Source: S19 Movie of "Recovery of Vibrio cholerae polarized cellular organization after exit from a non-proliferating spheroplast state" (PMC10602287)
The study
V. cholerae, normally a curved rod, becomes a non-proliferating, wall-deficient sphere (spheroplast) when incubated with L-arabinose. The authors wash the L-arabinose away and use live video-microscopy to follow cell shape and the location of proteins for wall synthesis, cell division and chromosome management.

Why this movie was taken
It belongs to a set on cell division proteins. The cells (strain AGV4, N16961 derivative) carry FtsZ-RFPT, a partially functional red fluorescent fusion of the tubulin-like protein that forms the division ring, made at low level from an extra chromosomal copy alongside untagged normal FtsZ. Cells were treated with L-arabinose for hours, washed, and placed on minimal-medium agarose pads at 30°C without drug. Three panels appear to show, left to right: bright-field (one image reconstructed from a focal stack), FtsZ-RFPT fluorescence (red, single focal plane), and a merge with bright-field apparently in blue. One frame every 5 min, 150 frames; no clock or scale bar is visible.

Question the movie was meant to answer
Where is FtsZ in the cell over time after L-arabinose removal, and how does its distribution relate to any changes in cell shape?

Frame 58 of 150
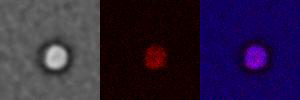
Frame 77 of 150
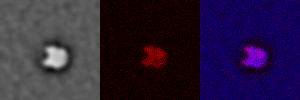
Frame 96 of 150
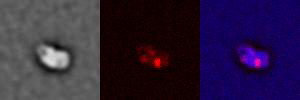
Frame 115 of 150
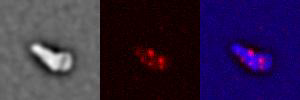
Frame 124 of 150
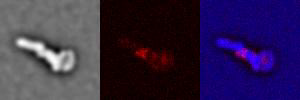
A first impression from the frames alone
The side that folds inward becomes the first outgrowing rod pole. The flank that flattens by about frames 58-64 becomes the notch (frames 69-81), then the end with the enclosed pocket (frames 90-98), and the straight narrow rod emerges from that same end (frames 103-115). The opposite side stays broad and rounded. Thus the first break in symmetry predicts the new growth axis about four hours ahead. Inference: folding may create high-curvature lobes or narrow tubes where MreB-guided wall synthesis can regain an axis, so the fold would act as a template for the rod and not just as damage. One cell cannot exclude coincidence.

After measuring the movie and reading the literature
Cells lengthen along the direction they folded inward
In four recovering cholera cells whose inward fold closed round a pocket, the first long axis lay along the fold, but the folded end clearly became the main narrow rod in only two, and a cell with no fold made a similar rod.

Two tests the causal claim needs cannot be run here: imaging MreB or new wall, and moving the fold. Two that could be run went partly against it. S8, with no engulfment, makes a rod end just as tapered (10-11 px against 15-18 px). S4, where engulfment fails, has its axis at 38-46 degrees before any notch and a deep notch 80-90 degrees away from the axis.

In the main movie the described sequence is real. The left flank flattens around frames 58-64, notches at 168-172 degrees in frames 70-78 and carries a pocket at 145-156 degrees in frames 84-98. The axis settles at 154-167 degrees, the tip stays at 145-155 degrees from frame 100, and the fold end is 8-10 px wide against 15-21 px. Drift is too small to matter.

The periplasm-labelled movies suggest what the notch is: not damage, but cytoplasm wrapping surplus periplasm. In S1, S2 and S3 the crescent is off-centre at frame 1, 10-32 degrees from the later notch. The flattening is thus unlikely to be the first break in symmetry, though the main cell has no marker to show this.

The first long axis follows the fold within about 20 degrees in 4 of 4 cells that complete engulfment, including the main one, and in 4 of 5 notched cells. The stronger claim, that the folded side becomes the first dominant rod, holds clearly in 2 of 5: the main cell and S1, and S1 branches elsewhere too. S3's fold end is narrow at first, then widens as stubs appear at every corner. S2 is broad at both ends. S4's rod grows from an arm beside the notch.

The paper reports that A22 and mecillinam allow engulfment but block elongation, so the fold alone is not sufficient; S8 shows it is not required. My reading is that the pouch biases the axis in completing cells and the Rod system then extends available lobes. Much of the match may be plain geometry, because arms closing round a pocket lengthen the cell that way. MreB guidance by the lobes remains untested.

The paper shows this cell (Fig 3A) and describes engulfment then elongation, but I found no fold-to-axis statement or plot. Rods from local bulges are known in B. subtilis (PMC5854468). What is left is a small, plausible extension based on four cells.

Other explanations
1. Plain geometry (about 25% as the whole explanation, likely contributing): arms closing round a pocket lengthen the cell that way, so fold and axis are one event, not cue and response. For: axis and notch change together in main, S1-S3; S4, where arms do not close, does not align. Against: the axis persists after the pocket shrinks or the vesicle leaves, though persistence needs no template.
2. Shared earlier polarity (about 10%): pouch and old pole may jointly set the axis; the paper says the two HubP foci never sit at the periplasmic excess and later mark a pole of the elongating sphere (Fig 6B). S4's axis predating its notch fits an earlier cue. No pole marker in the movies opened.
3. Coincidence (about 5% for the axis; open for which end becomes the rod): 4 of 5 notched cells align, but only 2 of 5 give a dominant rod at the fold end, and S8 tapers with no fold, so rod-end agreement in the main movie could be chance.
4. Drift, rotation or focus artefact (under 2%): little background movement in frames 60-100 and continuous shape change.

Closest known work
PMC10602287 (source, opened): same cell, same sequence of engulfment, elongation and branching, no fold-to-axis angle. PMC5854468 (Hussain et al. 2018, passages opened): B. subtilis spheres regain rods locally from small outward bulges flanked by inward curvature, with oriented MreB motion, and near-rod cells elongate along their long axis. Same: local deformation seeds a rod. Differs: Gram-positive, no periplasmic pouch, bulges appear random. Left as new: only that the axis follows the engulfment direction, in 4 of 4 completing cells measured. PMC6504236 and PMC6463199: abstracts seen only. The source's reference 49 (antibiotic-treated V. cholerae) was not found or opened and might already show this.

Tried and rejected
Stage drift. Early off-centre FtsZ or halo in the main cell as a sign of a crescent: no consistent offset and radial edges within about 1 px before frame 50, so the pouch cannot be shown there. 'Flattening is the first break in symmetry': rejected as a general statement, since S1-S3 have an off-centre crescent at frame 1. 'Fold needed for a tapered rod': rejected by S8, 10-11 against 15-18 px. 'Fold sufficient': against the reported A22 and mecillinam results. 'Every notch predicts the axis': rejected by S4. Outline of S3, S4 and S8 was cut off in a check and completed in a check. Not done: S5, S6 and S18-S29 movies (five-movie limit); MreB or wall-label imaging (not available); S2 movie frames after 61 in a check were cut off, judged from checks.

